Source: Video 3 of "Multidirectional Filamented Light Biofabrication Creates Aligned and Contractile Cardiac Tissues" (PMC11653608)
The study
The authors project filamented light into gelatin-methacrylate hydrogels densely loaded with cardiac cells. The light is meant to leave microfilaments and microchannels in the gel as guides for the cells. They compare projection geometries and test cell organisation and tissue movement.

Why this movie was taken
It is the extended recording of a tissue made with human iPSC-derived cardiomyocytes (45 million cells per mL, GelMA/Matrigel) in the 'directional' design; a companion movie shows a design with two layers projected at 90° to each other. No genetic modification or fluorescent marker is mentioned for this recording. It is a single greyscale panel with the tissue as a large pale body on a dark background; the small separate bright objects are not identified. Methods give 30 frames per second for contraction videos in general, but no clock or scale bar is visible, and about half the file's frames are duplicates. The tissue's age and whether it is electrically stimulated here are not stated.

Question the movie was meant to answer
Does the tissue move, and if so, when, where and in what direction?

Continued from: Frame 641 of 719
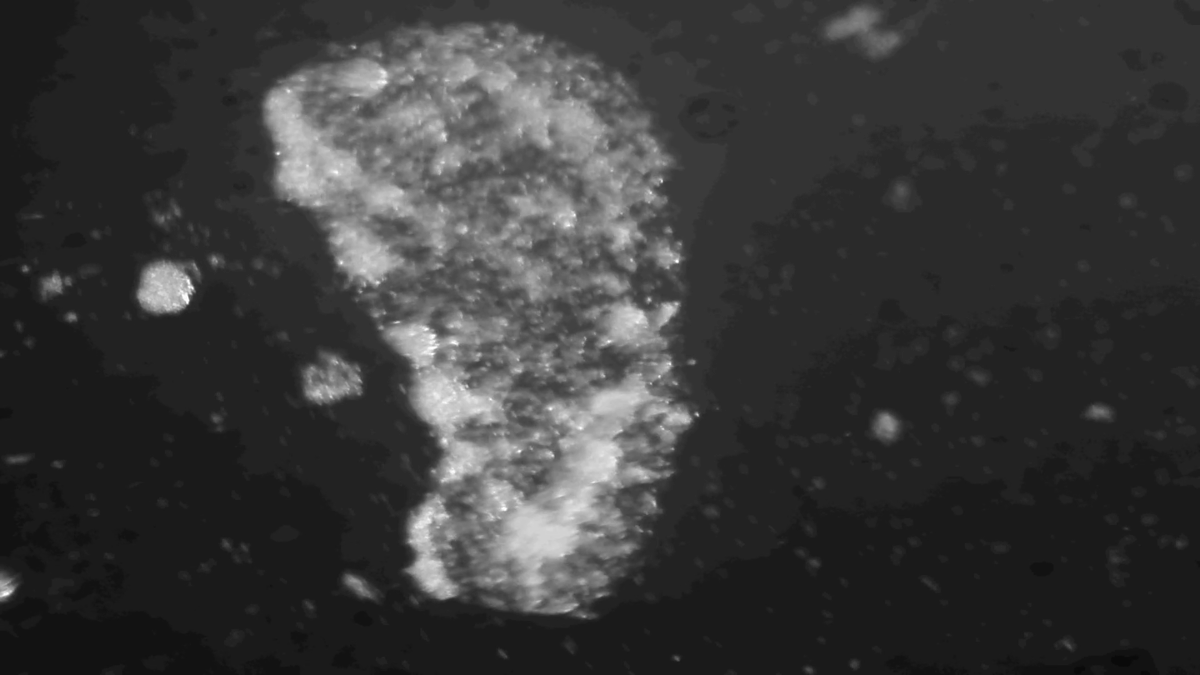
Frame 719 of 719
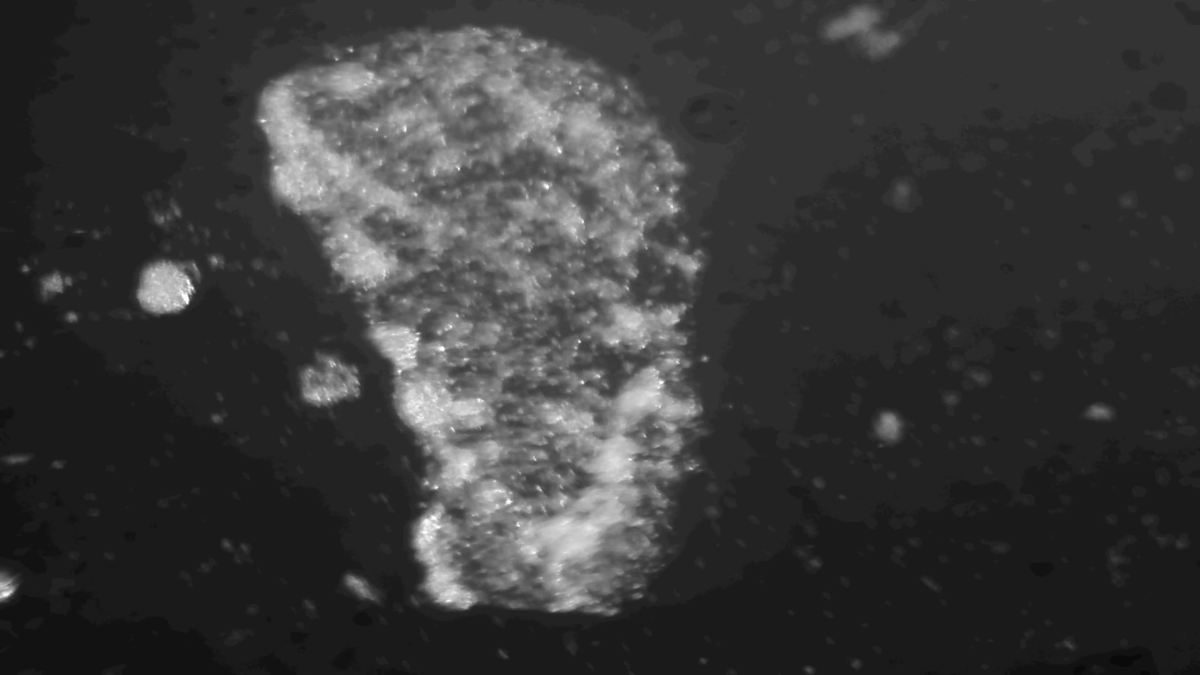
The tissue is back at mechanical rest after another complete beat, so cytosolic calcium is probably low and most cross-bridges have let go. In this last beat the opposite edge and the outer corner of the broad half pull in about a frame before the narrow tip and its band, as they did in the first beats, with the waist close alongside. The lead has thus passed from the broad half to the narrow half and back again. Four frames after the narrow half's peak the band is back and the opposite edge mostly so, while the waist and shoulder are still held in; the shoulder has only just passed its inward limit. The waist then recoils, quickly at first and with a slow tail, as expected if a viscoelastic gel settles after active force falls.

This makes 25 contractions overall, counting the one at the start, with none skipped or extra. The tissue moves rhythmically, mainly across its width, with the shoulder always after the opposite edge. This shows coupled contraction in which the timing between halves wanders by about six frames. It cannot show whether light-written filaments set its direction or what paces it, although a single fixed stimulus would not readily make the lead change sides.

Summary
The tissue beats as a coupled contractile body. iPSC-cardiomyocytes probably shorten as cytosolic calcium rises, pull on the shared gel, and release it as calcium falls; this movie records neither calcium nor voltage. Frame 1 catches a contraction under way, relaxation follows by frame 23, and the next contraction is visible at frame 31. The tissue contracts 25 times in 719 frames, counting the one at the start, about 29 frames apart (range about 26 to 32). That is about one per second only if playback is real time at 30 frames per second.

Narrow tip, band and waist contract in a nearly constant order, within about two frames of one another. The broad half's timing against them wanders. Its opposite edge leads the tip by about one and a half frames in the first beats, lags by about four near frame 405, draws level by frame 641 and leads again in the last beat. The concave shoulder follows that edge every time, by about two frames. Waist recoil is slower, then the tissue rests. The relaxed outline at frame 719 nearly matches frame 23, so the gel recovers elastically without obvious lasting deformation, and beating shows no fatigue.

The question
Yes, the tissue moves, and the movie clearly answers when and where. It contracts rhythmically throughout, with no skipped or extra beat. Frames 1 and 147 (contracted) against 23 and 719 (relaxed) show the waist narrowing by nearly a tenth while length changes by 1% or less. Motion is therefore mainly across the body, with the narrow end swinging toward the concave side. Frames 27 and 407 show the two orders: opposite edge and outer corner first, or narrow half first.

Direction is answered only partly. One focal plane misses out-of-plane motion, and without a visible filament axis or an unpatterned control, the movie cannot show that the design set the direction. Pacing also remains unknown, though a changing lead is not readily explained by one fixed stimulus.

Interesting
1. The lead passes between the two halves while the beat rate holds. A fixed mechanical delay should not change sign, so the first-firing site or conduction between halves probably shifts; in mouse cardiomyocyte cultures the site of origin of spontaneous beats switches often (PMC9541716). I am fairly sure of the changing order, unsure of its cause. Calcium or voltage imaging with motion tracking, then pacing from either end, would test whether the order becomes fixed.

2. Synchrony shapes the beat. When the broad half lags most, the outline shrinks by about 4.3% in area instead of 5.3%, and the upper waist stays pulled in longer, although the tip and opposite edge each travel as far as usual. The longer waist phase therefore probably comes from two contractions spread in time, not from slower calcium reuptake. The link is clear across the 24 full beats, but motion alone cannot prove its cause; force measurement while pacing the halves with set delays would test it.

3. A small detached body approaches the narrow end, covering about half its path by frame 147 and nearly all by frame 497. It swings with each beat but also moves during rests, and it slows although beating does not. Beat-driven flow could contribute, but a decaying bulk flow or settling fits the slowing better, and other bodies drift slightly too. Tracer beads before and after reversible blebbistatin arrest would separate these.

